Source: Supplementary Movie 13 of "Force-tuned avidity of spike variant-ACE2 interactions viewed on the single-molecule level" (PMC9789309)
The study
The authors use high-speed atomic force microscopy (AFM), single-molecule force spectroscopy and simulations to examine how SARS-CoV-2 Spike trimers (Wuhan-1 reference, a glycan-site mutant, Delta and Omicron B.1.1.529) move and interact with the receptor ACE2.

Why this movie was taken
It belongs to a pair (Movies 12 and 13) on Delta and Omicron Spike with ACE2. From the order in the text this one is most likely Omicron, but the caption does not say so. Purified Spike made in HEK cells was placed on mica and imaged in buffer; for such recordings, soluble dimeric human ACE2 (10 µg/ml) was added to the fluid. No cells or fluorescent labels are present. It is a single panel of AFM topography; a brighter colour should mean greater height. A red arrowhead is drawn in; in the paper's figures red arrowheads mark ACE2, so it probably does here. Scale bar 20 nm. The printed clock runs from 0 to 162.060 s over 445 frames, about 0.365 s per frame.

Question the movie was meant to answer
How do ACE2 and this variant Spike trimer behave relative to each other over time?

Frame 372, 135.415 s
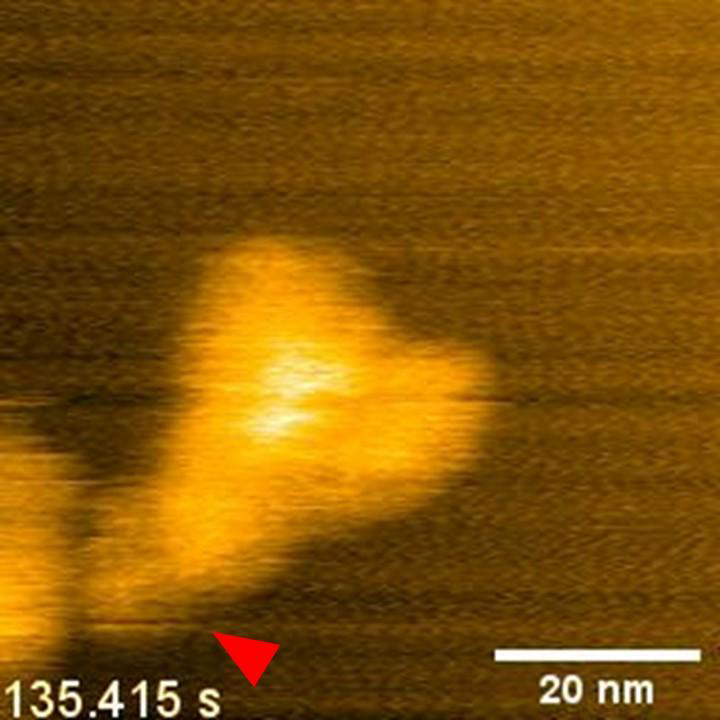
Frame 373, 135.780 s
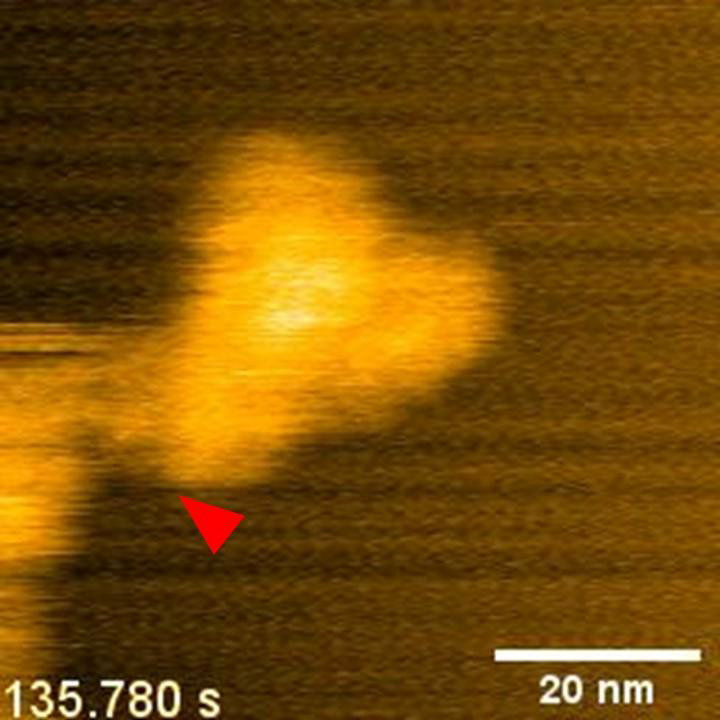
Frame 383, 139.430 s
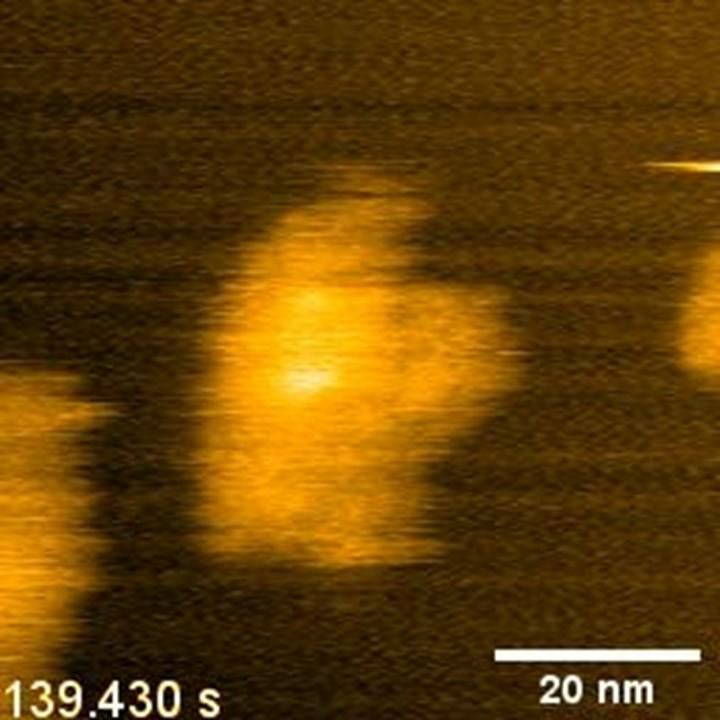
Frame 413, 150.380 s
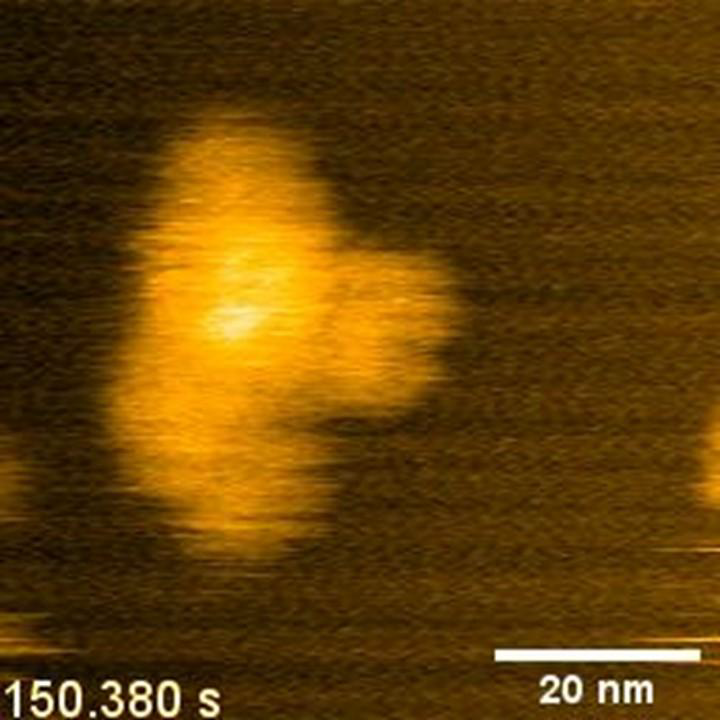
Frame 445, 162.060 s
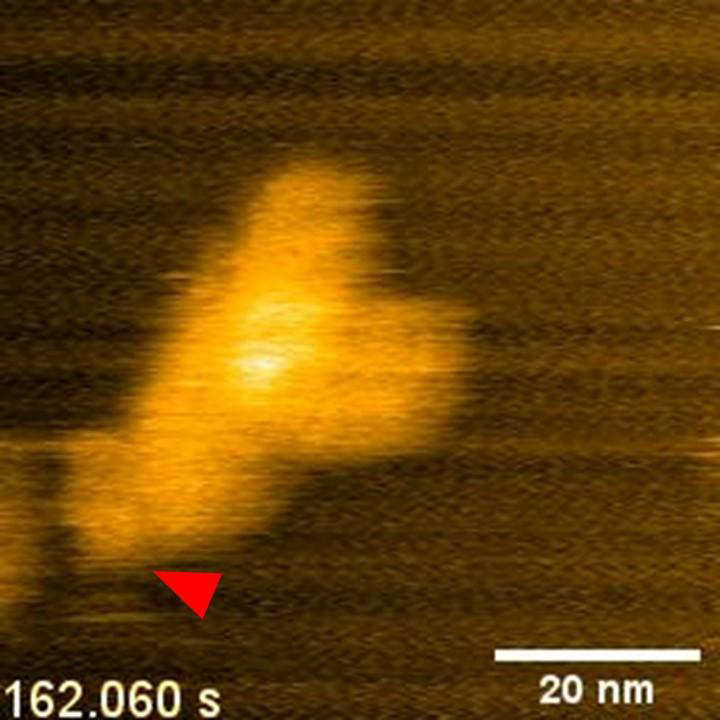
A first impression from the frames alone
The end-piece crosses between opposite flanks of the knob, as if the joint had preferred positions. Frames: the paler end-piece lies on the neighbour-facing flank at 135.415, 147.825 and 162.060 s. It lies on the inner flank, or hooks toward the side arm, at 143.445, 152.570 and 157.315 s. It was in line with the arm at 115.705 s, and already bent outward like a foot at 27.740 s. The knob and core stay comparatively fixed. Inference: ACE2 may pivot on a loose RBD-S1 joint with a few favoured orientations (inner, in line, outer), rather than drift continuously. That would let a held receptor sweep a wide angle. A turning RBD, or two partners alternating between flanks, would look similar. The neighbour or mica could create the favoured outer position.

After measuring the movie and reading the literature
Swinging arm tip without clear preferred positions
In one spike molecule filmed for 445 frames, the loose tip of one arm really swings from side to side, but its angles form one broad spread with no separable favoured positions, and 38 of the 55 most outward frames coincide with contact with a neighbouring particle.

Two decisive tests are missing: a matched ACE2-free recording, and an isolated trimer without a neighbour. Everything below concerns one molecule.

The lower arm of this Omicron Spike trimer (matched to Supp. Fig. 15a) carries a loose end that moves from one side of the taller knob to the other. After registration, it varies by SD 12.3 degrees about the core, against 4.4 and 5.4 for the other arms. Cited outward frames measure +35 to +39 degrees and two inward ones +4; the third, frame 432, sits near the mean. The swing is real, though the knob moves too (correlation 0.73).

Separate favoured positions are not supported. The angles form one broad, inward-skewed hump, and a one-mode test is not rejected in 5 of 5 series. That test found three synthetic wells every time at the side arm's noise level, in eight runs, but only once in eight at SD 8 degrees. The end tends back toward 10-20 degrees from both sides, partly as expected from noise. Against this reading, two Gaussians fit better than one over the whole movie, and inward stays are slightly longer than surrogates predict (longest 17 frames, p 0.047, uncorrected). These are the remaining hints of a favoured inward state.

Outward positions coincide with the neighbouring particle: contact in 38 of 55 frames beyond 30 degrees, about 15 of 248 below 20. Because an outward tip approaches the neighbour anyway, this does not show holding, and 17 of the 55 lack contact. It does make an intrinsic outer position unsafe to infer.

Wide swinging probably does not need ACE2. The paper reports free Wuhan RBDs sweeping 160 +/- 18 degrees. My rough dot tracking of Movie 2 gave ranges of 121-150 degrees. In Movie 19, probably Omicron without ACE2 by text order and layout, the lower arm has SD 22-32 depending on the chosen centre, with a noisier side arm as well. These are whole-arm measures under other conditions; they show that wide swinging is ordinary, not that the ranges are equal.

The end-piece is not securely ACE2 throughout. Authors' arrowheads on the lower arm are red, orange and white; no key for orange or white was found in the passages read. Mean angles under red and white are equal.

Arc-like RBD motion is reported by the source, and cryo-EM describes an RBD-ACE2 swing of about 9.5 degrees in Beta and Kappa. The finding is best read as known flexibility, seen in selected frames as discrete states.

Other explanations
(a) Favoured ACE2 orientations on a loose RBD-S1 joint, about 12%: hold at 378-394, uncorrected surrogate excess, two-Gaussian fit over all frames; against: no second mode or second rest angle, only 3 direct jumps, knob moves too. (b) Outer stays are adhesion to, or image merging with, the neighbour: about 45%, and compatible with the best reading; for: contact in 38 of 55 outer frames; against: 17 of 55 without measured contact (e.g. 222-227, 269-272), correlation with neighbour edge 0.08, and an outward tip approaches the neighbour anyway. (c) ACE2 exchange, different pieces at different times, about 15%: authors' arrowheads on the lower arm change colour (419 orange, 432 white), and Supp. Fig. 15a shows red-white-red; against: mean angle equal under red (17.2, n=175) and white (17.1, n=28) arrowheads, which does not exclude exchange. (d) Scan-line artefact alone, under 5%: streaks occur, but the body recurs in successive frames and the other arms vary far less.

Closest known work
Nearest opened: PMC9789309 (source): same preparation, swinging quantified for free RBDs, not for the ACE2-side piece. PMC8688474 (opened in passages): cryo-EM 3D variability shows RBD-1-ACE2 swinging by about 9.4-9.5 deg, called continuous for Beta, against 6.2-8.0 for the free up RBD; same kind of motion, but Beta and Kappa, smaller range, no mica. PMC13528683 (opened in passages): high-speed AFM and force spectroscopy of the ancestral and nine variant spikes with the same angular-displacement measure; no favoured ACE2 angles in passages read. PMC7661960 and PMC7553147: search abstracts only. Left as new: only an unproven hint of a longer inward stay in one molecule.

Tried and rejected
Dip test alone: missed synthetic two-well data, so Silverman with power tests added. Dot tracking in Movie 2: the scale bar was misread, so radii (33-36 nm) are wrong, and the largest blob may be a trail crossing; angles do not depend on scale but are rough. Dot tracking in Movie 19 failed; masks first had a wrong centre; a check is corrected but centre-sensitive, and its side arm is also noisier (SD 8.5-10.9). Orange-arrowhead counts rejected for colour leak. Movies 6 and 12 not measured.

